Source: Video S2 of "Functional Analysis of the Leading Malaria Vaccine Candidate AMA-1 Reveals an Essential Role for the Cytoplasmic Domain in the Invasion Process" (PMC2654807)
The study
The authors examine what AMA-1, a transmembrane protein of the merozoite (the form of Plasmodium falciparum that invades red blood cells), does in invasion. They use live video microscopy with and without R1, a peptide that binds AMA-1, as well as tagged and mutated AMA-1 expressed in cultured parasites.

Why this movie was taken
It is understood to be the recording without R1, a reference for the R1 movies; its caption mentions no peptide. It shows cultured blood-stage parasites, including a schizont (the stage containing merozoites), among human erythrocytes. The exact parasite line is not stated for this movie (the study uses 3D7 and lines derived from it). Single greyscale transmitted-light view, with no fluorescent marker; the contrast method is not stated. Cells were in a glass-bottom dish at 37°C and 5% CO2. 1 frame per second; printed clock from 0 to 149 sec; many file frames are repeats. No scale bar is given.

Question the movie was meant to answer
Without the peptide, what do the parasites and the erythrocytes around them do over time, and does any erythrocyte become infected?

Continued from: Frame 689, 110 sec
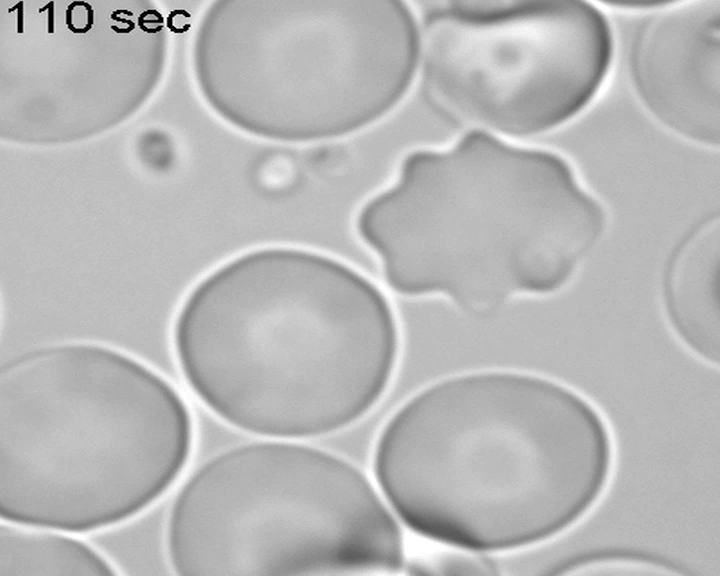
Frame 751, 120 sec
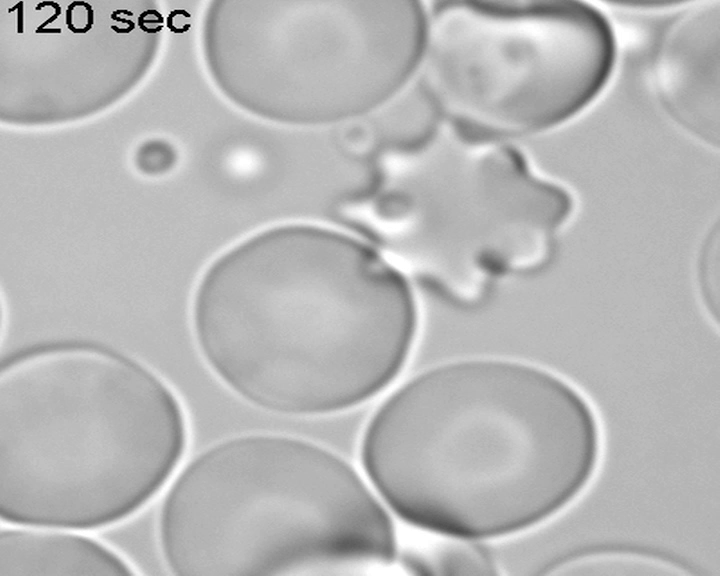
The invaded erythrocyte's echinocytosis has sharply accelerated, turning blunt scallops into deep, crowded spicules. The change begins at 113 to 114 seconds with a fold on the side facing the gap, spreads between 115 and 118, and reaches much of the margin by 120, some 40 seconds after entry. Its outlined area drops by about a sixth from 111 seconds, which would suit shrinkage or rounding up, although tilting could contribute. The membrane and spectrin skeleton are probably buckling outward together.

The round feature that appears beside the first fold by 117 seconds is probably a spicule or pit seen end-on: it grows out of that fold within about three seconds, and the two nearby free merozoites are still outside. It is not the parasite that entered, whose pale ring is still visible on the opposite side, next to a second dark fold, until about 119 seconds before it becomes obscured. The central erythrocyte puckers where a spicule touches it, probably from local pressing.

One merozoite reaches the upper erythrocyte's edge while its partner leaves focus. A bright body again overlaps the margin of the second-attack erythrocyte, without renewed creasing.

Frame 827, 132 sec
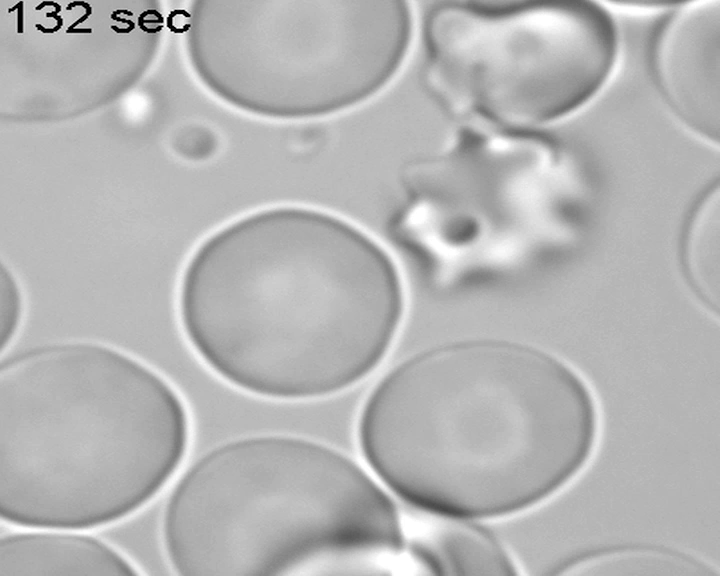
The invaded erythrocyte's echinocytosis progresses about 50 seconds after entry, as its broad lobes sharpen into narrower spicules around a more compact body. Further rounding up and some loss of volume would fit, though volume is not measured and the cell also appears to tilt, leaving one side blurred at 132 seconds.

The round feature near its gap-facing margin persists while the surrounding spicules change, and by 132 seconds it is a compact, dark oval inside the outline. It has stayed on that side since it arose from the first fold, opposite the place where the parasite entered and was last seen, so rotation has not carried the parasite there. A lasting membrane pit or a spicule seen end-on fits best; a second parasite would need an entry that was not seen. The first parasite itself is now lost among folds.

The central erythrocyte loses its pucker by about 126 seconds as the spicules lift away, supporting local pressing and elastic recovery. Free merozoites still move between cell edges. One near the second-attack erythrocyte disappears from view without creasing it. The folded erythrocyte's nearby edge crumples, possibly from rolling or from an early shape response of its own; its rounded spot keeps its place.

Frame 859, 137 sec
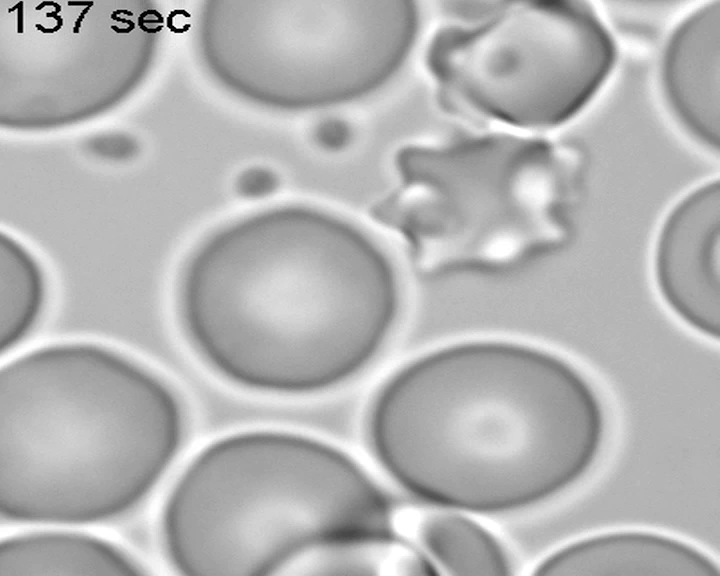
The invaded erythrocyte has largely settled into its spiculated form, nearly a minute after entry. Its spicules keep much the same arrangement from 133 to 136 seconds and its body shrinks little further, so the rapid phase of shape change has slowed. The membrane and spectrin skeleton may be near a new mechanical balance. The crisper margin at 137 is mainly refocusing.

The round feature near the gap-facing side keeps its place among the spicules but fades, becoming hard to separate from nearby folds by 137. A membrane pit or spicule moving out of focus would fit, since the parasite went in on the other side. A smaller dark spot appears on that other side at 134, among folds, so such spots cannot count parasites.

Three free merozoites are still outside cells, one beside the smooth central erythrocyte without denting it. The rounded spot on the folded erythrocyte, present since about 91 seconds, is still there and sharpens with focus at 137, when the cell also looks more compact with an uneven edge. A merozoite fixed on or in the cell would fit such persistence, but so would a dimple, and no entry was seen.

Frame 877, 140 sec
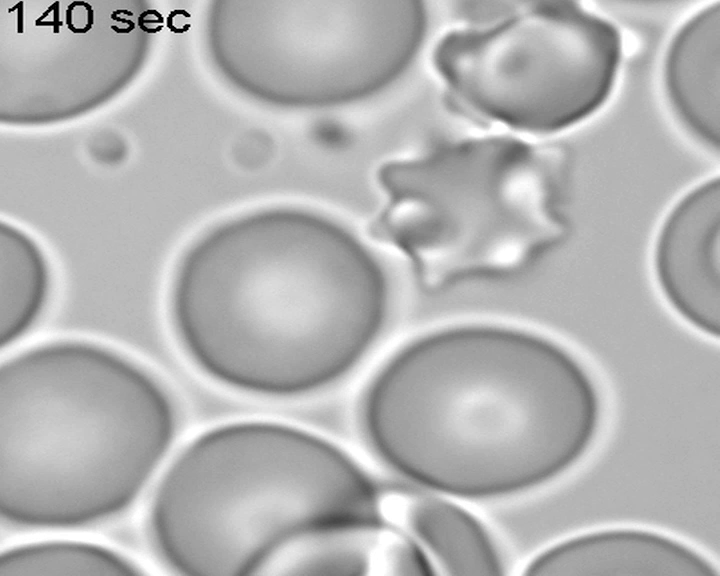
The invaded erythrocyte is holding its echinocyte shape about a minute after entry: the same spicules persist as the cell drifts and rocks slightly, without obvious further shrinkage. This supports a new mechanical balance in its membrane and spectrin skeleton. The oval near its gap-facing side sharpens again by 139 to 140 seconds in the same place, so its fading at 137 was probably defocus. That persistence shows a lasting structure rather than a passing fold, but a pit at the base of a spicule would last just as long, and its position opposite the entry site argues against the known parasite.

The free merozoites are not firmly attached. One alternates between elongated and round outlines each second, as if tumbling; another leaves the central erythrocyte's edge and its contrast flips as it probably bobs in depth. Brownian motion could account for both in bodies this small. A third hovers by the upper erythrocyte without denting it.

The folded erythrocyte's outline rounds slightly while its spot stays and its edge remains uneven; rolling, relaxation or early spiculation would fit, and no entry is seen.

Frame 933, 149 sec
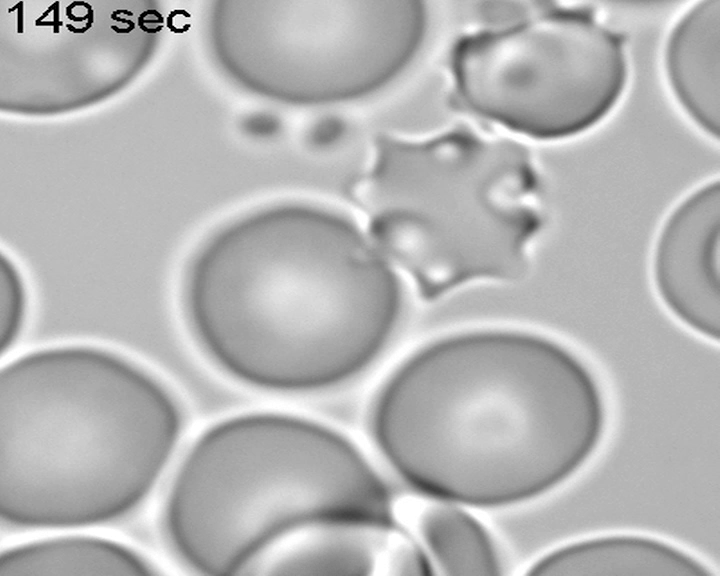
The invaded erythrocyte remains an echinocyte about 70 seconds after entry, showing no recovery. It drifts and tips against the central erythrocyte, whose touching edge develops small creases at 147 to 149 seconds; this cell puckered and recovered before, so local spicule pressure fits better than invasion. The oval near the gap-facing side becomes a pale ring at 147 and a bright patch at 149, resembling patches at the bases of other spicules. That supports a membrane pit or spicule there; the parasite, which entered on the other side, can no longer be picked out.

Two free merozoites pair just below an upper erythrocyte, without denting it. A third turns bright as focus shifts, then leaves the gap; a bright spot over the nearest cell at 149 may be it, lying above or below. The folded erythrocyte keeps its rounded spot while small dark points spread along its margin from about 144 seconds, probably early spicules. Together these suggest that a second merozoite acted on this cell, but spicules can form without entry, so infection is unproven.

In all, one of many contacts led to apparent invasion, entry beginning about 55 seconds after egress.

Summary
In *P. falciparum* blood stages, a schizont bursts its erythrocyte so that merozoites can infect new ones. Here the schizont ruptured between 14 and 15 sec, leaving a rounded residual body with hemozoin. Most merozoites repeatedly touched erythrocytes and came away, which fits weak, reversible adhesion, although passive drift explains some contacts. One crossed the already irregular scalloped erythrocyte, stayed at its margin from 56 sec and turned end-on by 64 to 65. It entered from 69 to 70 and was inside by about 77 sec, with only local denting, consistent with reorientation and then actin-myosin pulling through a moving junction. AMA-1 and the junction were not visible. A second merozoite creased another erythrocyte at 80 sec but had let go by about 85, and the membrane recovered. The invaded cell deepened its scallops from about 105 sec, formed deep spicules by 120 and kept this echinocyte form to 149. The central erythrocyte stayed uninfected.

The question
Mostly answered: without peptide, the schizont releases merozoites, they contact several erythrocytes, and one erythrocyte apparently becomes infected. The best evidence is the lasting end-on contact, the smooth one-way entry over about eight seconds, and the pale-rimmed body that stays at the entry site until about 119 sec, when folds hide it. Echinocytosis supports an attack but not entry, because merozoites blocked by R1 also induce it (PMC4344246). The round feature on the opposite side after 116 sec is probably a pit or spicule. Without a marker or depth information, surface sliding is not fully excluded. The folded erythrocyte may be a second infection, so the total is uncertain. As one recording without R1, this cannot show what AMA-1 does; that needs the R1 movies.

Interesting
1. The folded erythrocyte may also be infected. A bright spot settles over it from 72 sec; around 91 a dark rounded spot appears at or beside that place and lasts to 149, and spicules line its margin from about 144. Confidence is low: no entry was seen, it was misshapen from the start, and spicules can form without entry. Fluorescent merozoites and a host-membrane dye, imaged in depth, would test this.

2. The successful merozoite hardly deformed its host, whereas the one that creased its erythrocyte most sharply let go. Elsewhere, strong deformation goes with success (PMC4344246). The invaded cell's irregular shape might have made it easier to enter or quicker to spiculate. Confidence is low from one event of each kind. Deformation, entry and spiculation could be compared between smooth and mildly crenated cells, with calcium imaging.

3. Merozoites often moved in pairs and chains, most clearly before 62 sec, with pairs again around 94 to 98, 106, 113 and 149. Weak adhesion between sisters or invisible membrane scraps might hold them together, or they may only meet by chance. I am moderately sure of the early grouping, but not of its cause. Labelling vacuole and host membranes through egress, then comparing invasion by grouped and single merozoites, would test this.

